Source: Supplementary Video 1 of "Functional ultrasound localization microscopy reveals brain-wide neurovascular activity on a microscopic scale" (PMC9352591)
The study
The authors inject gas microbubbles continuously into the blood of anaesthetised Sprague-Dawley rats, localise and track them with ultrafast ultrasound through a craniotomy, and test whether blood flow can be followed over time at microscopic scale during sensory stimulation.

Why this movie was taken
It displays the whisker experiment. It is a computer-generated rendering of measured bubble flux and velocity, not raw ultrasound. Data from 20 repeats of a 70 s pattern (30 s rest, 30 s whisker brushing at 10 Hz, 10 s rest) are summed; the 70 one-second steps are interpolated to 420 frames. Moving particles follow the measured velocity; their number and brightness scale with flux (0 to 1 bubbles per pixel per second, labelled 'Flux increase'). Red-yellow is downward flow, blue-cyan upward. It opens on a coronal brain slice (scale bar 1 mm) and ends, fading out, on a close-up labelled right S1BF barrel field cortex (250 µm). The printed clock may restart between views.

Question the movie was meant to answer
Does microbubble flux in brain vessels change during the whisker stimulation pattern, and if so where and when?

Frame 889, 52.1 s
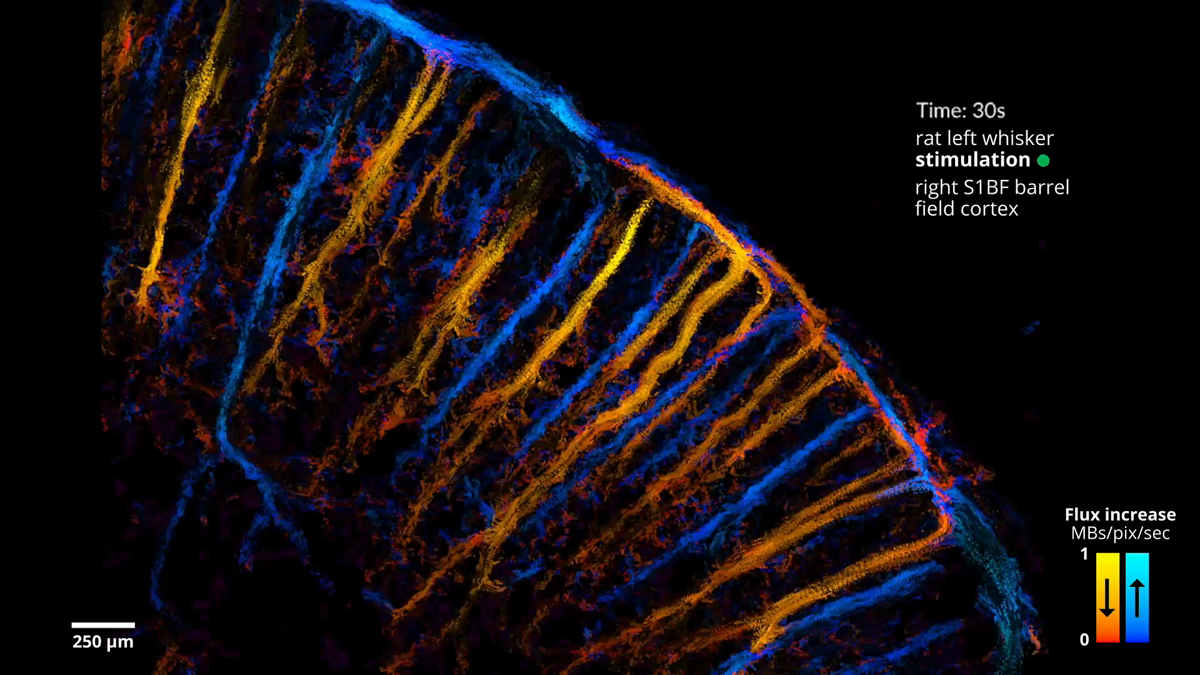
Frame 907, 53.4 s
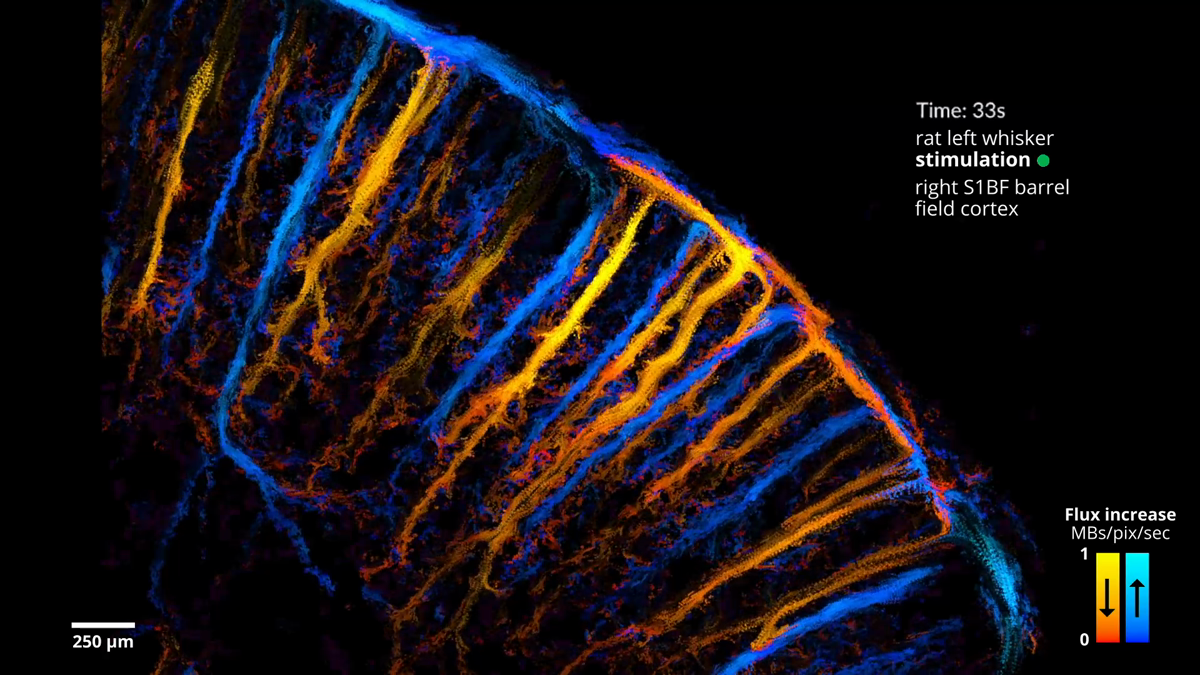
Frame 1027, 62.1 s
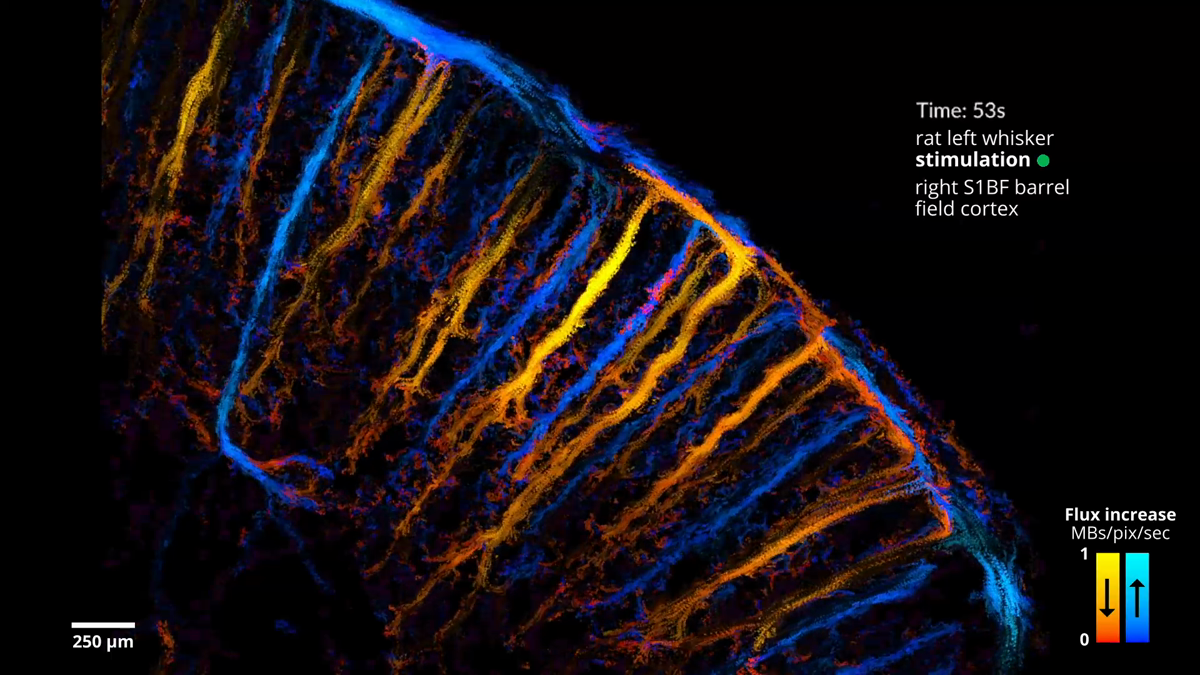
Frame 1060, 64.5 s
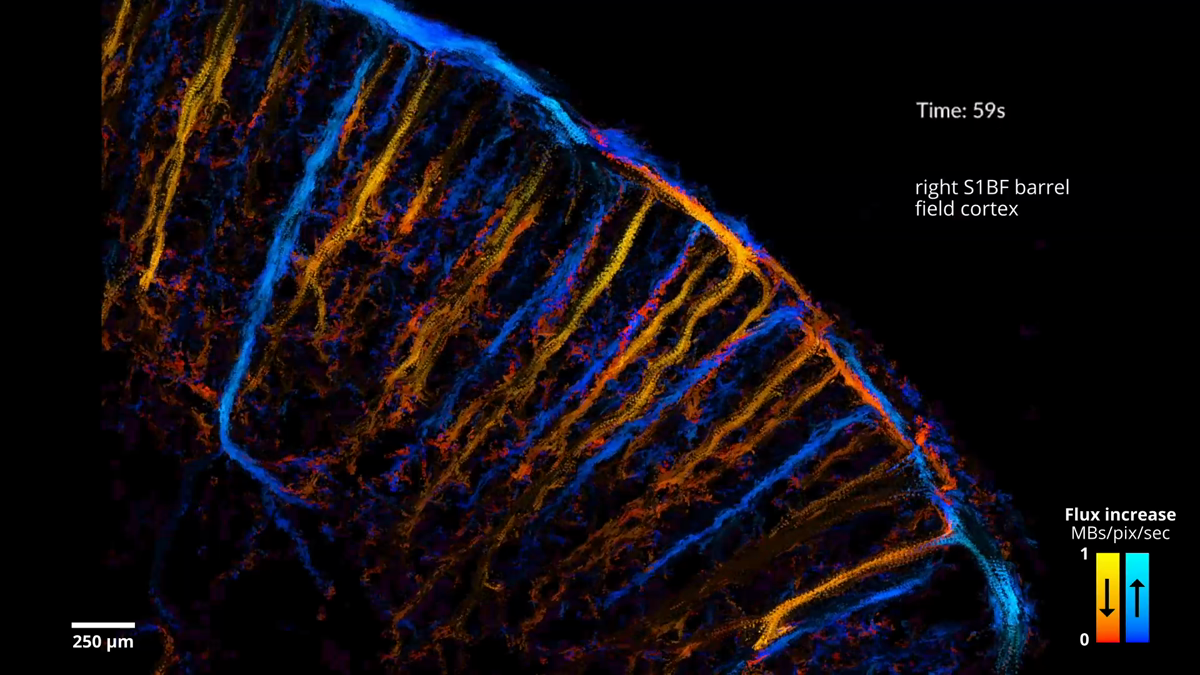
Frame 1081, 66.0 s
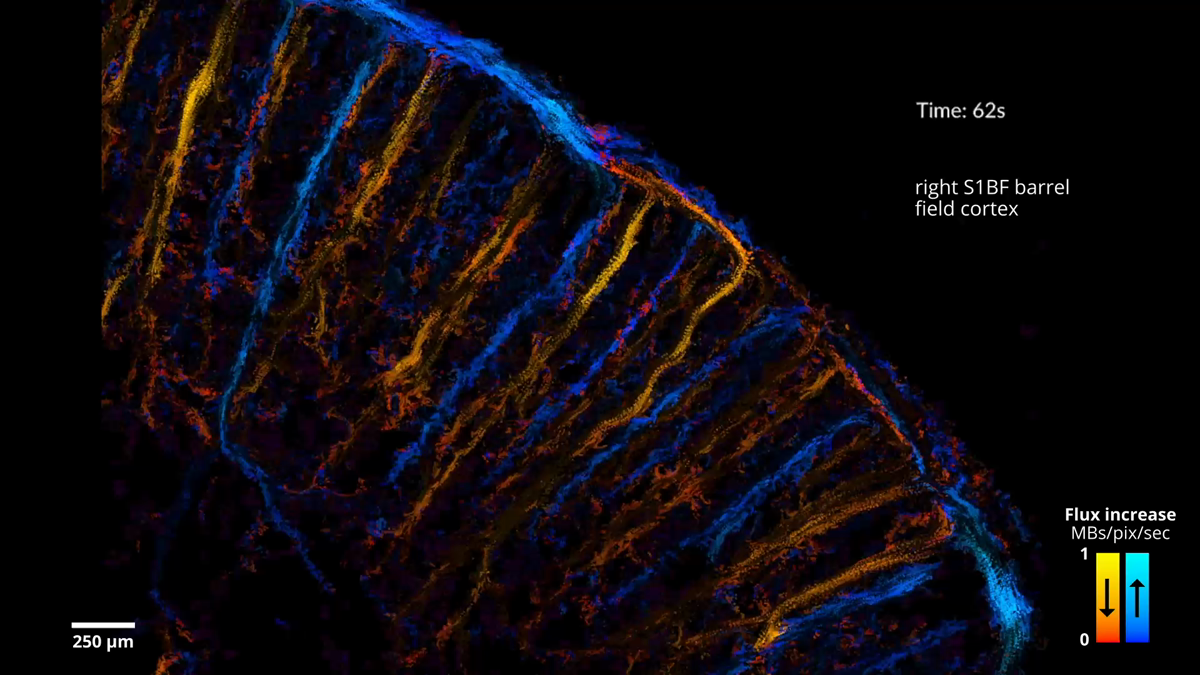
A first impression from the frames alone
The response may be bounded by an arterial supply territory rather than only by the active neurons. Seen: the strongest gains are in branches of a feeder flowing away from the midline. The lateral ascending vessel, probably a pial artery flowing the opposite way, carries no more on average during brushing than rest, and its trunk is weakly correlated despite high flux. Streams near it do not hold their gain. Known: middle cerebral branches climb this side, and pial arteries interconnect. Inference: relaxation reaching one upstream artery but not its neighbour could give the haemodynamic map a vascular edge. A feeder running medial to lateral is also worth tracing, as it may be an out-of-plane middle cerebral loop or a collateral. The atlas border could simply coincide.

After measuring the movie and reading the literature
Whisker blood-flow response probably not edged by arteries
In one rat brain slice, the blood-flow rise during whisker brushing weakens before it reaches the point where two surface vessels meet and continues past one vessel's visible reach on the other side, so an artery's supply area is not needed to explain its edge, though this movie cannot rule it out.

The tests that would settle this finding cannot be made here: neuronal activity was not recorded, the surface arteries cannot be traced out of the plane, and there is one rat, one slice and one stimulus. The edge of the response, the meeting point of the two surface vessels and the drawn barrel-field border also lie in the same place, so position alone cannot separate them.

What is seen. A surface vessel running away from the midline brightens by 67-199% during brushing. Of five arterioles read as its branches, three gain more than 130%, one 39-56% and one only 18%. A second surface vessel climbs from the lateral side. Its upper segment hardly changes (+2 to +11%), but its lower part rises 23-34%. That rise is uneven and may partly be a sideways shift, and Fig 4c shows the vessel mostly as a decrease. It is probably an artery, because it thins as it climbs and seems to enter descending streams, but a vein is not excluded. Of two descending streams beside it, one gains about 40% and one does not. Gain also fades late in the feeder, so fading is not special to its neighbour.

If a supply boundary set the edge, gain should stay high through the feeder's reach and drop at the meeting point. In the small background vessels it falls from +127% at the centre to +29% before that point, and to nothing just beyond it. The fall is not smooth: there is a bump of +51 to +60% on the way, and an abrupt drop between two neighbouring feeder arterioles. The feeder's percent gain is also highest towards its far end, which a simple fall with distance does not predict. On the medial side the response continues past the feeder's visible start, where one of two arterioles measured gains clearly (+95%). The responding strip resembles the drawn barrel field more than the feeder's visible reach.

What is inferred. A response centred on active cortex and weakening with distance fits best (about 65%). An arterial boundary remains possible (about 15%), and dilation weakening along vessel walls would look alike.

The paper plots the pattern (Figs 1e, 4c-e) and assigns it to S1BF; I found no supply-territory account in the passages read, but several figures and the supplementary figures remained unopened. The nearest other papers opened cover backward recruitment of surface arteries (PMC8270975) and surface-artery anatomy over barrel cortex (PMC6026131). The other movies cannot test the claim. What is left is one noisy arteriole at a vessel junction.

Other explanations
A. An arterial territory limits the response (the finding's claim), about 15%. For: 3 of the 3 largest arteriole gains measured are feeder branches, the distal feeder gains most (+199%), the upper trunk is flat (+2 to +11%), F is flat, and the edge does lie at the meeting point. Against: most of the fall lies inside the feeder's reach; the response crosses into cortex not visibly supplied by the feeder; E2 and the lower trunk gain.
B. Region choice, display and sampling noise make the trunk and nearby streams look inert, about 15% as the main cause. For: trunk change ranges from +2 to +34% by segment; F varies from 63 to 180 between rest blocks (CV 0.42) without stimulus. Against: Fig 1e and Fig 4c, computed from data and not from the rendering, also show trunk and F as weak or negative.
C. The ascending trunk is a vein, about 20% (about identity, not exclusive with the others); if so the finding's premise fails. For: neighbouring surface veins also flow upward; its drift between kept frames (3 px) matches upward veins (mostly 1-3 px) and not arterioles (0-1 px), though this test is unreliable for fast flow. Against: largest laterally, thins as it climbs, appears continuous with descending F and E2.
D. F is fed by the feeder's end and not the trunk. For: F's residual fluctuations follow the feeder end (r 0.37, shift range -0.33 to 0.25) and distal feeder (0.50, range not computed), not the trunk (-0.29, -0.44). Exploratory, from one vessel; if true, a feeder-supplied arteriole fails to respond, which counts against A.

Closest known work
Nearest opened: PMC9352591 (source): same rat data and maps; attributes the response to S1BF; in the passages read, arterial supply is not tested.
PMC8270975 (opened by keyword): in mouse whisker cortex, stimulation dilates vessels from capillary branches to penetrating and pial arterioles, and pial dilation is said to integrate backward signals from several penetrating arterioles. Same: the upstream surface artery joins the response. Differs: single arbors by two-photon with calcium, no territory edge.
PMC6026131 (opened by keyword): maps pial arteries, their interconnections and watershed lines against barrel cortex in mice. Same: the anatomy the claim needs. Differs: fixed tissue, no responses.
PMC7481125 and PMC6286957 (abstracts only): backward dilation of pial arteries; vascular gap junctions contributing to it. No supply-boundary test in either abstract.
Left as new: at most an untested question about one vessel junction. Five literature searches returned no paper stating a pial-territory edge of the whisker response; this is limited and not evidence of absence.

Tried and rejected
Whole-brain angular profile for background vessels: contaminated at 28° and 44-60° by the drawn outline and labels, so repeated in the close-up. In that whole-brain view a band at 12°, lateral to the trunk, also gained (+32% arterioles, +46% venules, +22% background, t 3.1-5.1), but the mirror hemisphere shows gains of similar size (8°: +61%, +102%; 0°: background +33%), so it is not claimed. A medial upward surface vessel near the start of the feeder falls -34% (t -3.7), so trunk-like flat or falling segments also occur well away from the lateral edge; Fig 1e and 4c show that segment as negative too. Pattern drift to tell artery from vein: inconclusive. Line-shaped region missed the lateral vein (mean 7.6); redone as polygon, +30%, t 1.6. Patches between streams: -19% (E2-F), +6% (below F), +35% (D-E), too variable to use alone. Co-fluctuation to assign supply: suggestive for F, uninformative for E2.

